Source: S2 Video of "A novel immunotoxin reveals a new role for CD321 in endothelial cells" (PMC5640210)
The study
The authors raised a rat monoclonal antibody, 90G4, that binds mouse CD321, a junctional adhesion molecule on the surface of endothelial cells. They pair it with DT3C, a recombinant diphtheria toxin that lacks its own receptor-binding part and carries an antibody-binding domain. DT3C is designed to block protein synthesis only if the antibody complex is taken up by a cell.

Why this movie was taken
It is the 90G4 + DT3C condition (100 ng per well) in mouse SVEC4-10 endothelial cells, with the complex apparently added at the same time as the cells were seeded (10,000 per well, 96-well plate). A separate movie shows the isotype control antibody with DT3C. Label-free phase contrast, IncuCyte, one field, one image every 3 h; printed clock from day 0, 0:00 to day 4, 0:00. Field 1.58 x 1.19 mm; scale bar 300 µm.

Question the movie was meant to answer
How do the shape, movement, number and coverage of the cells change, if at all, over four days with this complex present, and when?

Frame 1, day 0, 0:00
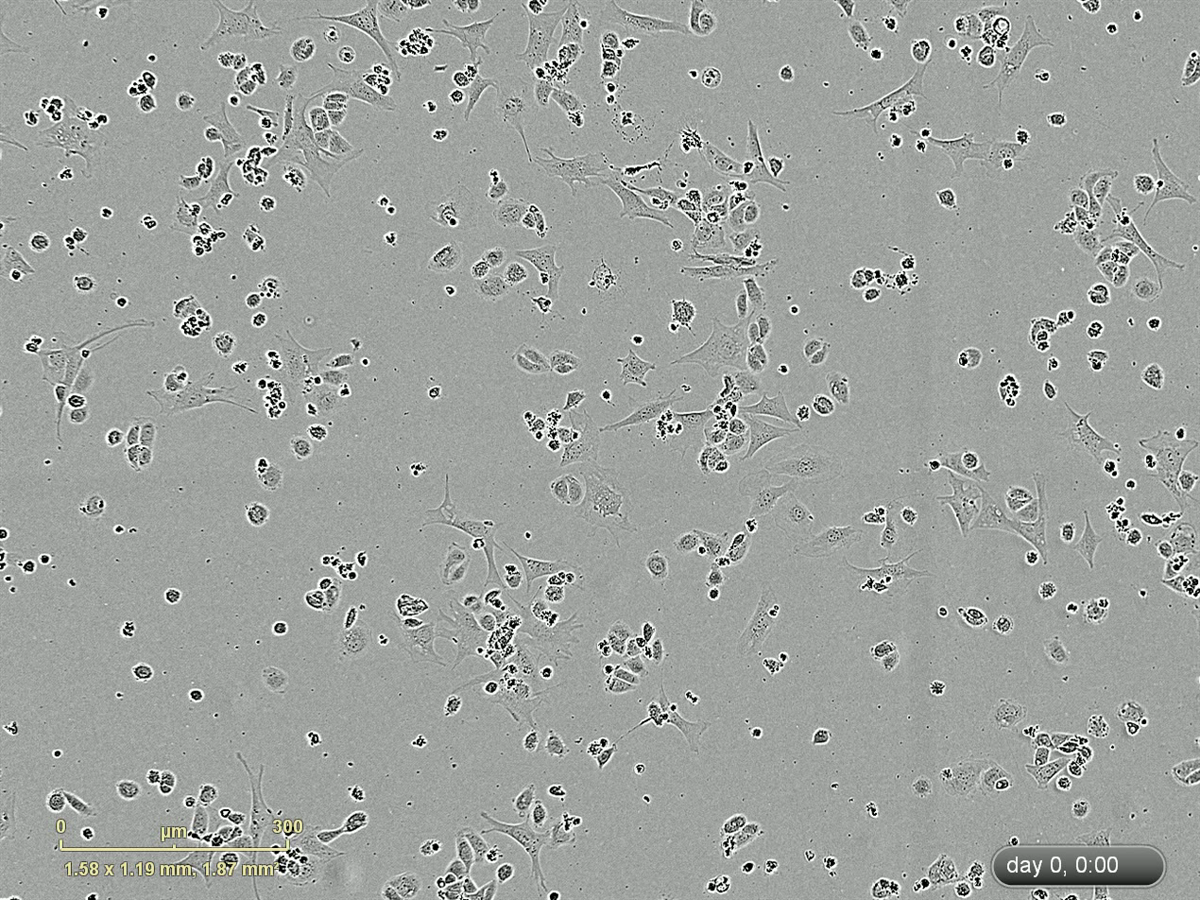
SVEC4-10 cells, an SV40-immortalised mouse endothelial line, normally settle, spread by pushing out actin-driven lamellae onto new adhesions, migrate, divide and join into a sheet. CD321 (JAM-A) is a surface adhesion protein that contributes to their cell-cell junctions. Here it also serves as a possible entry port: if 90G4 carries DT3C into endosomes, the toxin's catalytic part should reach the cytosol and, as known for diphtheria toxin, ADP-ribosylate elongation factor 2 and stop translation. Short-lived proteins would then run down, so growth should fail before the cells die, probably over many hours. A complex left on the surface should do little.

At clock zero the culture is sparse, with no continuous monolayer, and the attached cells take two shapes. Some are broad or stretched, with pointed processes and thin margins; many more are compact ovals, singly, in pairs or in small islands. The isotype-control culture has both shapes at the same clock time, and there the compact cells abut as cobblestone islands, so most ovals here are probably settled compact cells rather than late attachers. That control already covers much more of its field, while this culture has many clusters of small, dense bodies and granular, shrunken cells. Toxicity has probably begun before the first image, though unequal seeding or harvest damage could contribute.

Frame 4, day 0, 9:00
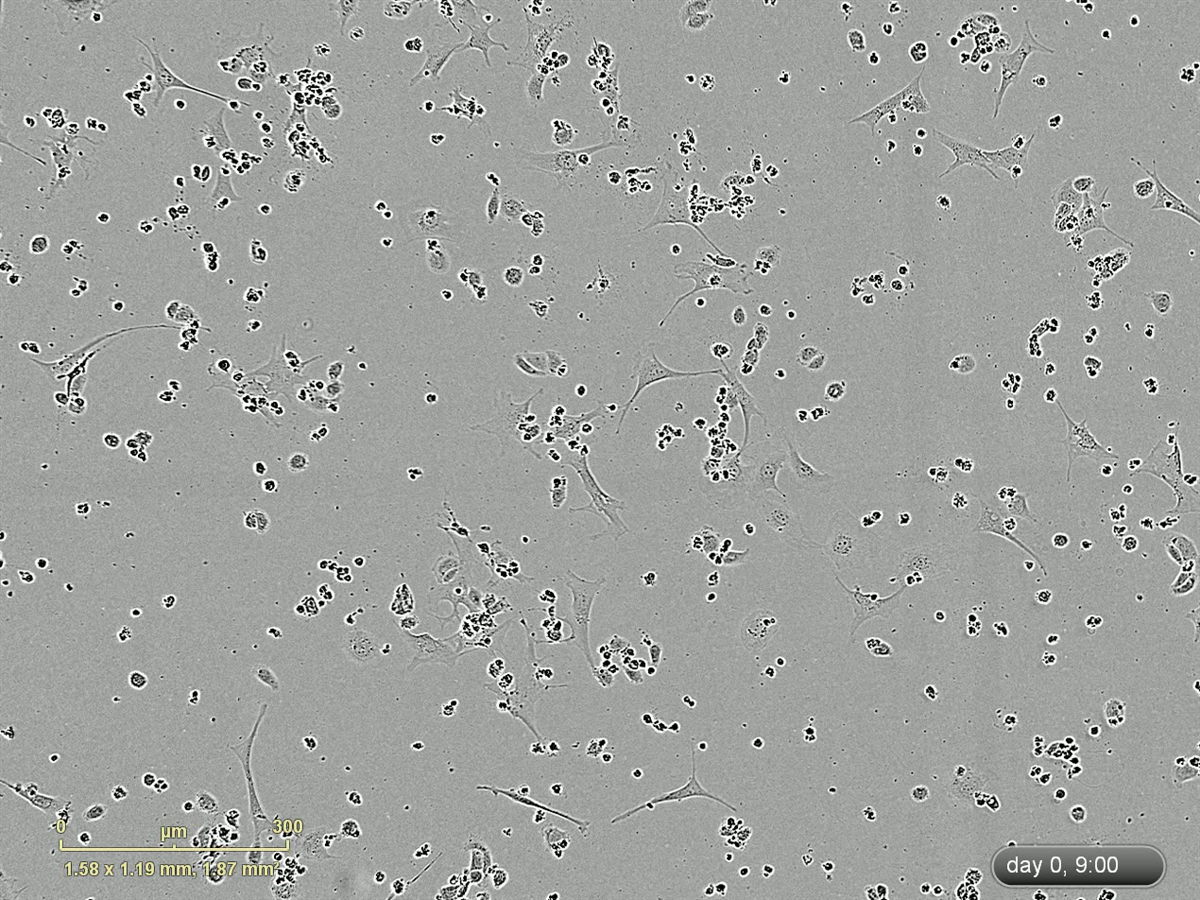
The culture is losing cells instead of filling the bare substrate, and the decline is spread over the whole nine hours. Intact cells become fewer, and in crowded groups whole compact cells give way to grape-like clusters of small, dense bodies, a shape that suggests apoptosis. Most of the remaining ovals and pairs sit in place, then shrink or break up; the pairs may be sisters that divided once before failing.

The surviving flat cells still crawl and change shape from one image to the next, so their actin and adhesions still work. Several have narrowed into spindles with long, thin processes, which could be migration in sparse culture or early loss of spreading.

Over the same hours the isotype-control culture gains cover and keeps its compact cells, so seeding damage or free toxin alone is an unlikely cause. Translation block by internalised DT3C fits better. With related Pseudomonas exotoxin immunotoxins, loss of the short-lived survival protein Mcl-1 helps trigger apoptosis (PMC7408526), and the same route is probable here. Growth failure and death would then overlap.

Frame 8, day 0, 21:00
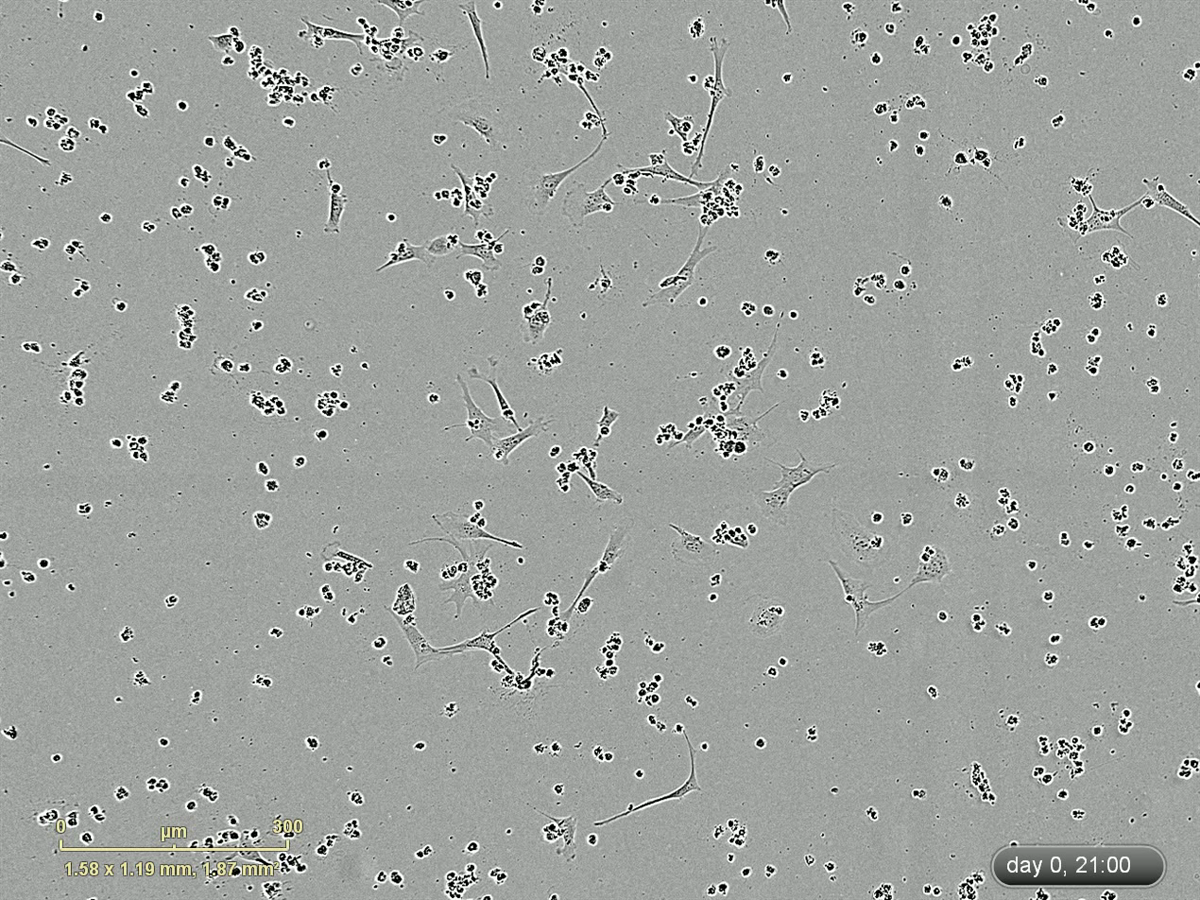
The dying fraction is running to completion while a small, motile fraction persists. Most of the oval and round cells left at 9 h have become tight clusters of dense bodies by 21 h. They fail one at a time: an oval pair near the centre loses one partner by about 15 h and the other by 21 h. Flat cells are not spared, especially toward the sides, where several have vanished or become fragments. This staggered loss suits cells crossing a death threshold at different times, probably because uptake of 90G4-DT3C varies.

The survivors, now nearly all stretched cells, still relocate and reshape every few hours, many as spindles with long tails, so at least some of the narrowing I noted earlier is migration rather than failing adhesion. They probably received little cytosolic toxin, or have longer-lived protein reserves; the compact form may also display or take up more CD321, which is untested here. They gain no ground: I see no clear division, and the substrate stays bare. The isotype-control culture has nearly closed into a monolayer by this time, so the loss depends on 90G4 and is not ordinary seeding damage.

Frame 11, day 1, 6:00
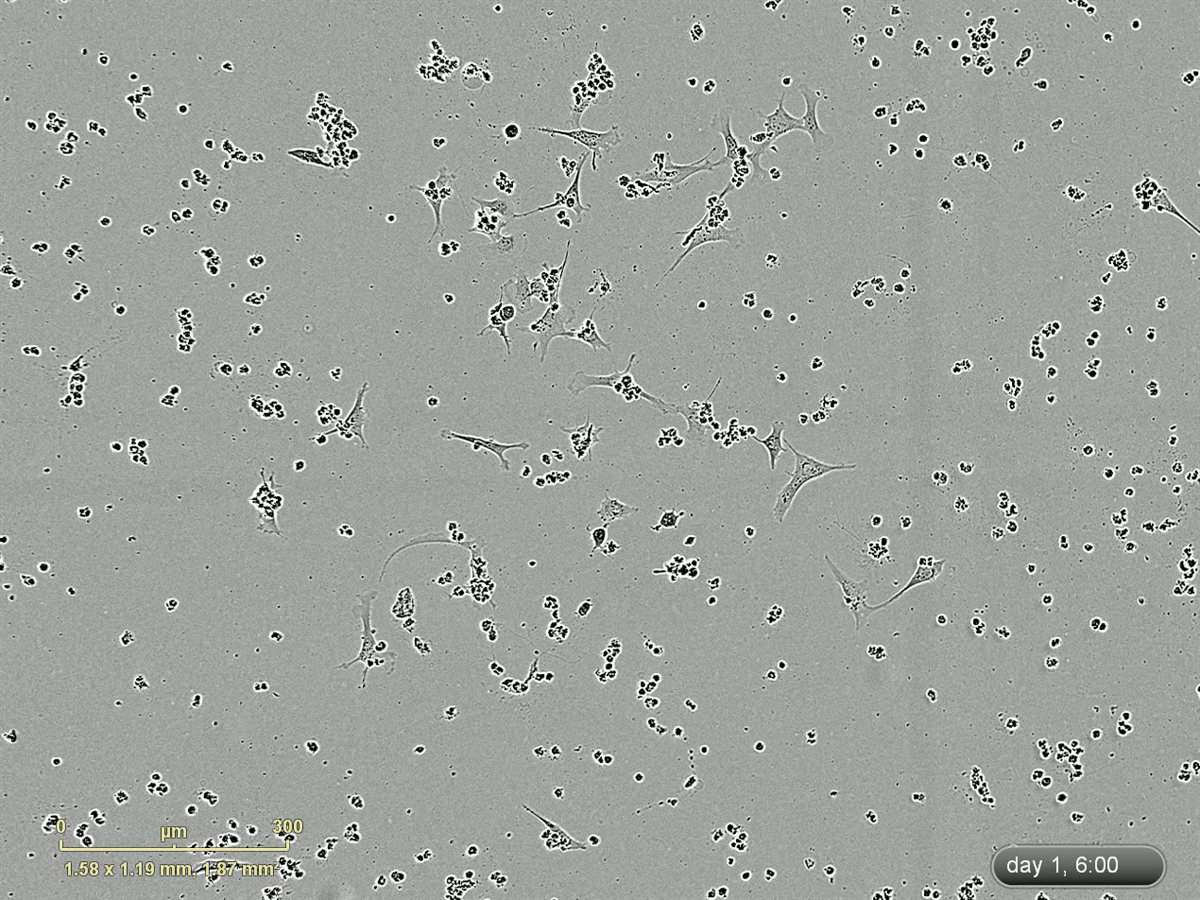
The surviving SVEC4-10 cells are still dying, now mostly after spreading. Death is quick once it starts: the sickle-shaped cell near the lower edge is a trail of beads within 3 h, a flat cell beside the linked pair becomes a cluster of dense bodies between 3:00 and 6:00, and below the centre two spread cells shrink to dark bodies as a neighbour retracts. This fits abrupt execution, probably apoptosis, after a variable delay, as expected if translation block slowly drains survival proteins. So the motile fraction I described as persisting is at least partly delayed, not resistant.

The remaining cells, mainly in a central belt, still crawl and pull dead neighbours along: clusters move with them, while debris in cell-free areas hardly shifts. Adhesion to the cell surface could explain this; engulfment, known in other endothelial cells, is possible but unresolved here. One rounded cell might be mitotic, but I see no daughters, and coverage does not recover.

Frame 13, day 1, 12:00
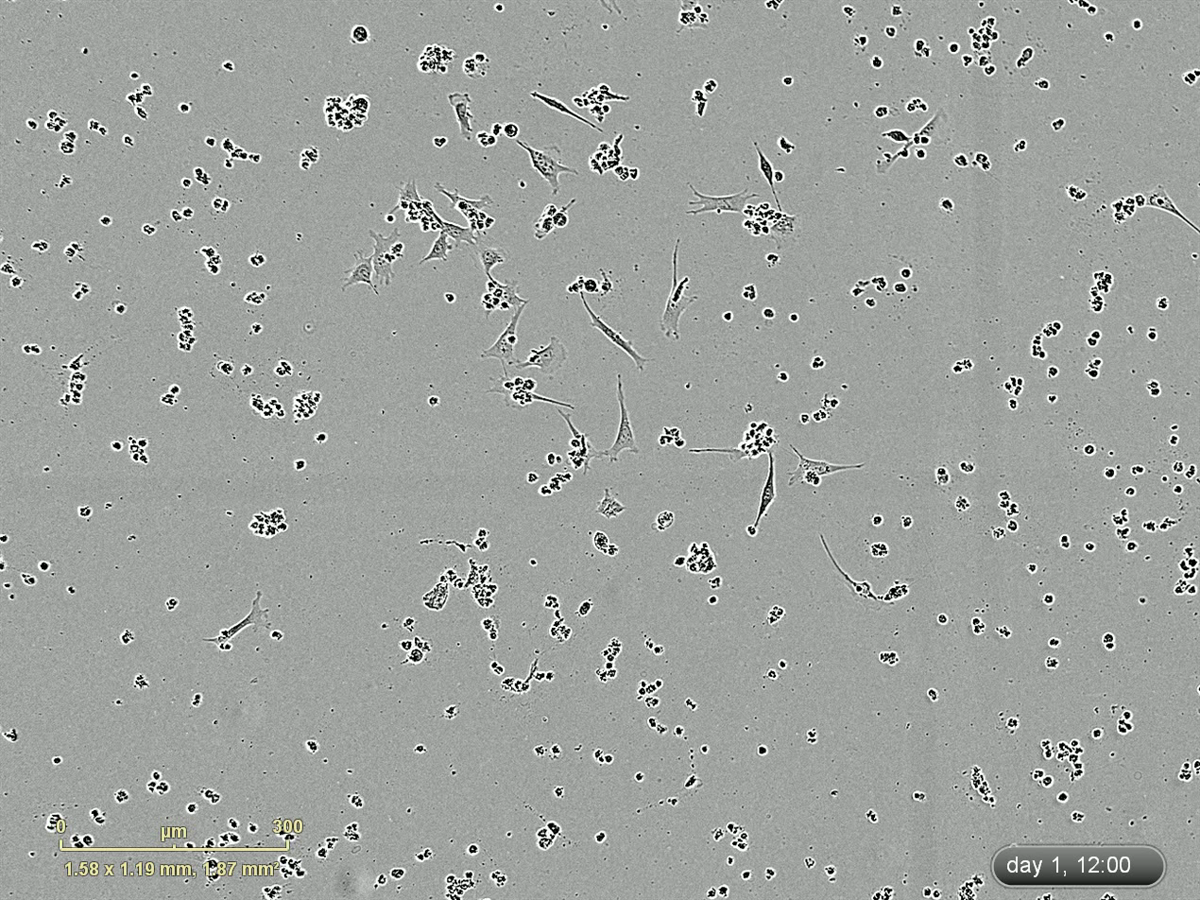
The SVEC4-10 culture is now losing mostly its outlying cells, while the central group roughly holds its number. The arc-shaped cell below the centre keeps its outline until 9:00 and is a string of beads by 12:00; the lower-edge spindle collapses into dense bodies in that same window. Two debris-laden cells on the left end as compact clusters, and the linked pair on the right has shrunk to a thin strand beside a clump. The delay before death therefore still varies, but the collapse itself stays short, again consistent with apoptosis after slow protein depletion.

The central cells regroup and switch between spindle and broad shapes within 3 h, so actin turnover and adhesion still work. They may have taken up little toxin, or be late responders. The rounded cells neither yield visible daughters nor respread, making mitosis unlikely for them. Division elsewhere could be missed among these fast-moving cells, but coverage does not recover.

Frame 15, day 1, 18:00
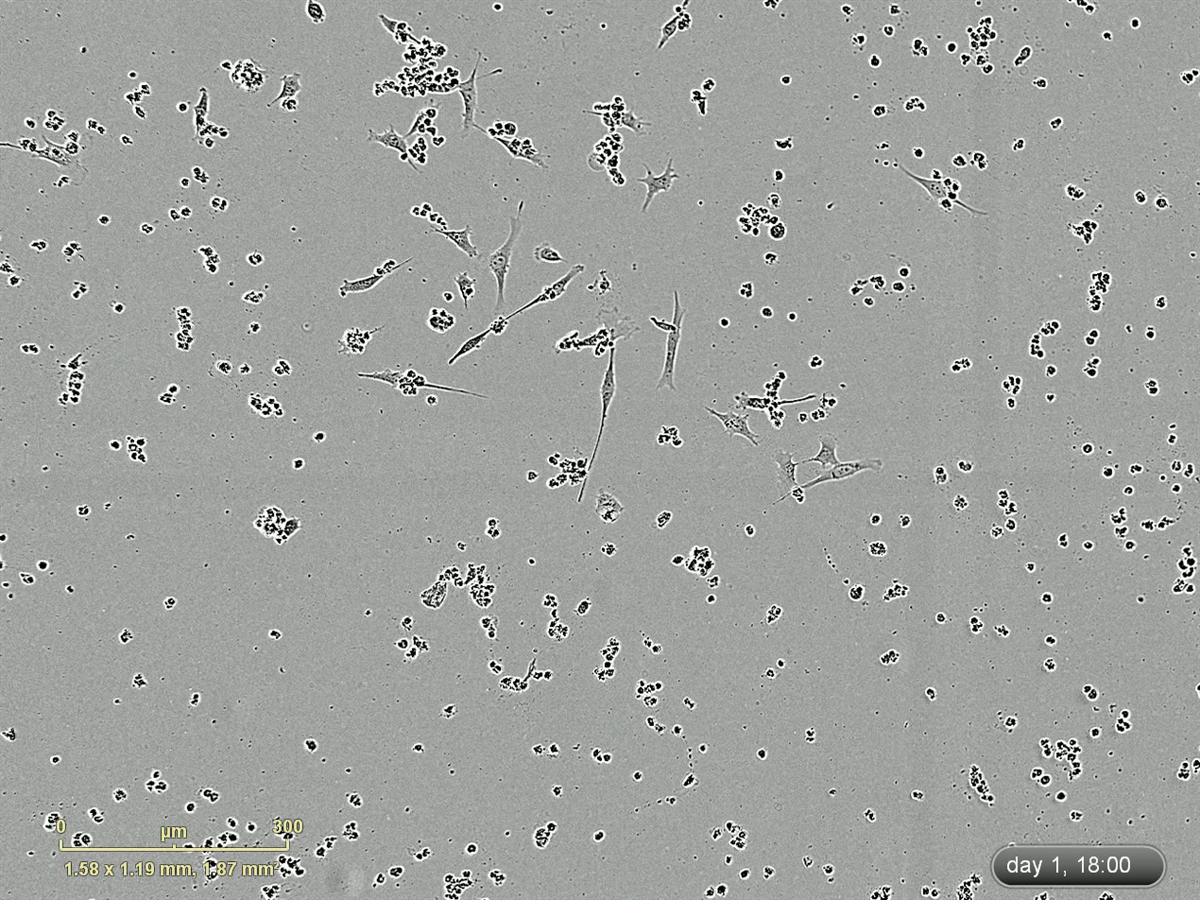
The last outlying SVEC4-10 cells in the lower half are dying, while motile survivors in the upper and central field roughly hold their number. The curved spindle below and to the right of the centre is intact but contracting at 15:00. By 18:00 it is a condensed body with beads along its former tail, which fits retraction followed by apoptotic fragmentation. The isolated cell on the lower left narrows, then is lost, leaving only small bodies. Both still fit delayed death from translation block.

The survivors keep crawling and gather the dead: near the top, clusters that were separate at 12:00 form one large pile beside living cells. That supports adhesion and dragging, though uptake remains unresolved. One central cell has stretched to about 200 µm, probably because its rear lags behind detachment. Cells entering at the edges and loss elsewhere could balance the count, so it does not prove recovery; I see no clear division, and coverage stays very low.

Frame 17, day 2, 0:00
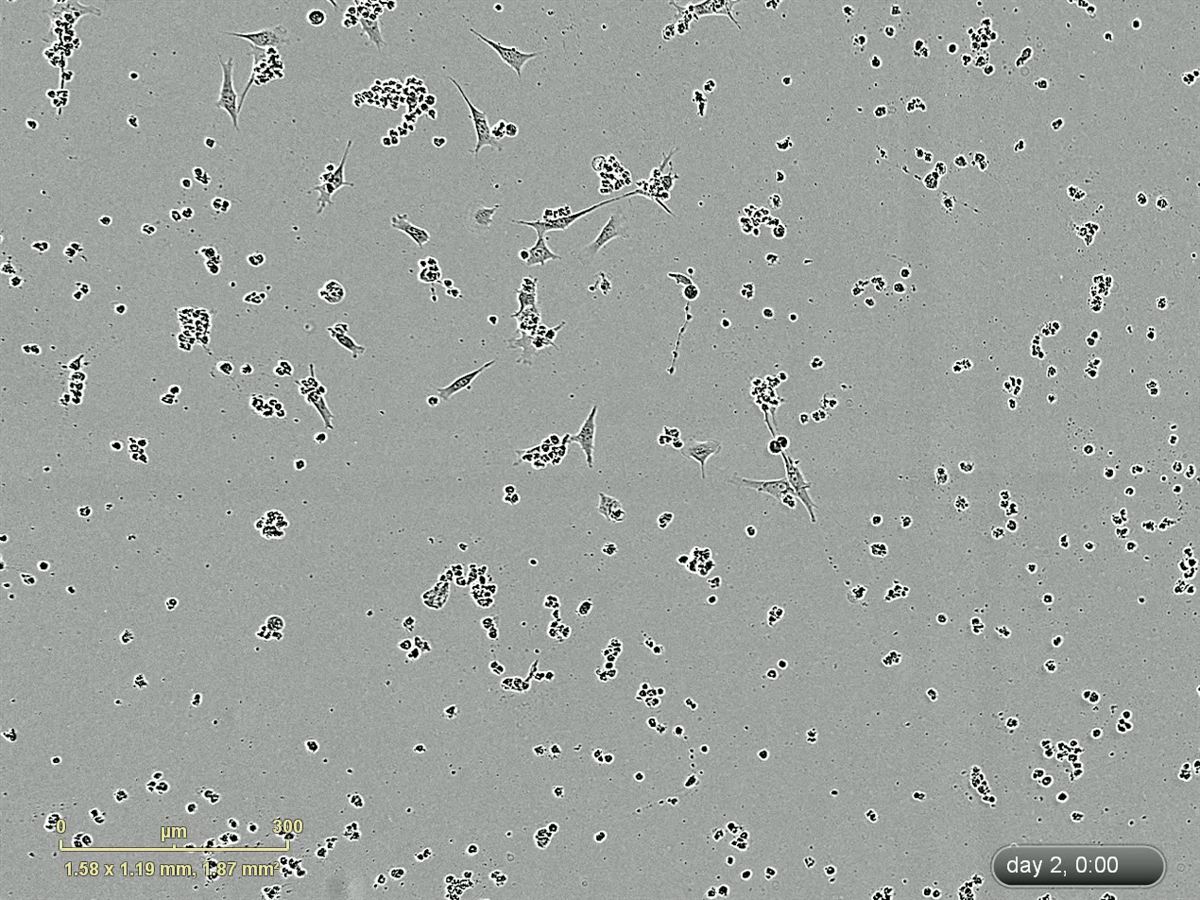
SVEC4-10 cells are now being lost mainly from the right of the culture, while survivors in the upper left and centre roughly hold their number. The upper-right spindle and the one right of centre both look intact at 21:00. By 0:00 one is a clump of small bodies, and the other a condensed body with a beaded tail, which suggests retraction then apoptotic fragmentation. No spread cell remains in the right third. Death so late still fits delayed translation block.

The network of about five cells that formed below and right of centre at 21:00 loosens without visible fragmentation. By 0:00 two spread cells lie beside two equal, smooth, touching round bodies held by thin strands, and a third broad cell lies nearby. Such a pair looks more like one cell finishing mitosis on its retraction fibres than like the beaded or granular dying cells, though one image cannot prove it. Division would require new cyclin, so that cell would still be translating.

The very stretched cell shortens to about 80 µm and survives, supporting my lagging-rear explanation. Survivors also leave the large upper pile of dead bodies behind, so most of that material was attached externally, not engulfed. Coverage does not recover.

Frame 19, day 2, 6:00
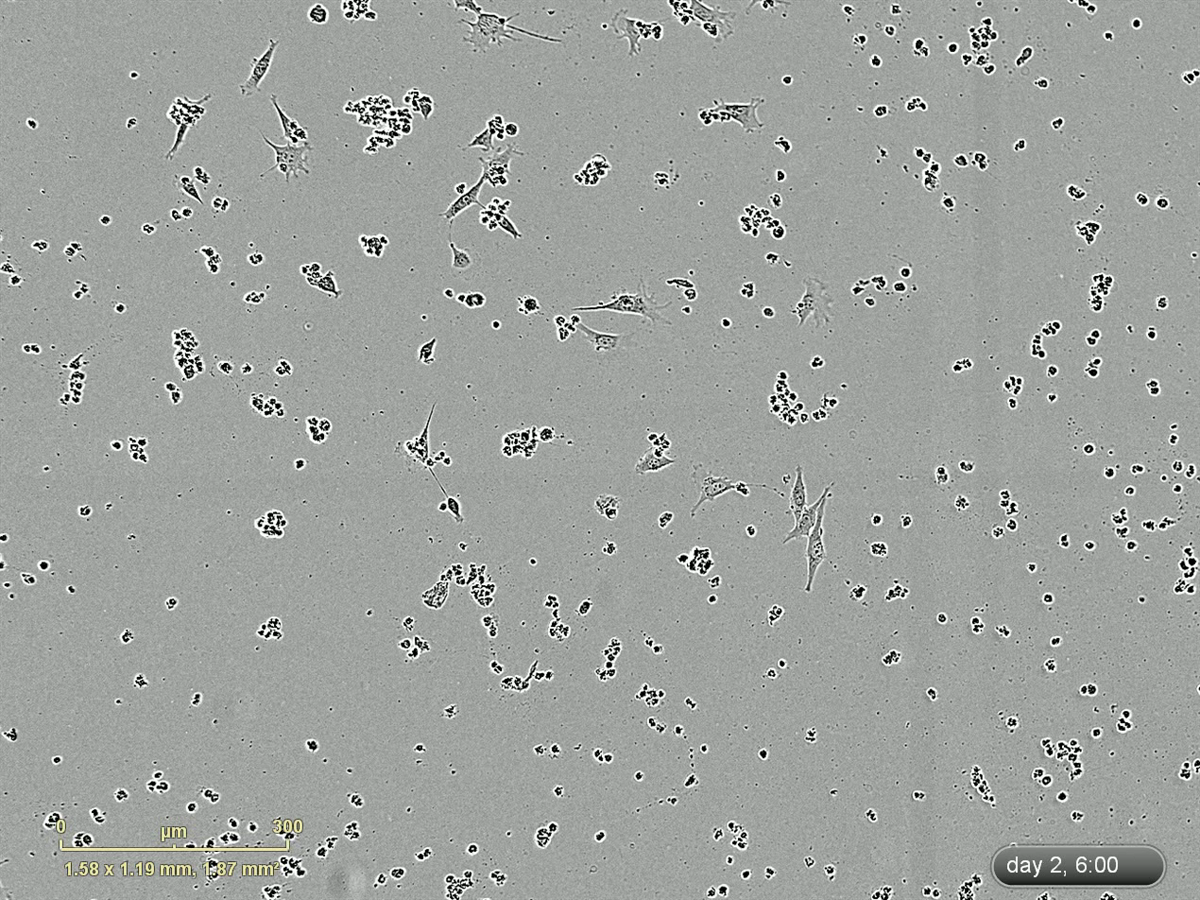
Death is slowing among the surviving SVEC4-10 cells: at 6:00 about as many spread cells remain as at 0:00, and I see no unambiguous new collapse. Debris-laden cells do give way to compact clusters left of centre, but living cells could have moved off and left that debris behind.

The touching round pair below and right of centre has probably respread as two daughters. By 3:00 that group has four spread cells in place of two plus the pair, no fragments remain where the pair lay, and all four cells persist at 6:00. Temporary rounding, or a cell crawling in, cannot be excluded with 3 h sampling, but completed division is the simplest reading, and it implies that some survivors make enough protein to cycle.

Elsewhere a broad cell now occupies bare substrate right of centre, and survivors still switch between spindle and spread forms. They have probably kept enough translation to survive, through low toxin uptake. Coverage stays very low, and cells crossing the upper edge could also prop up the count.

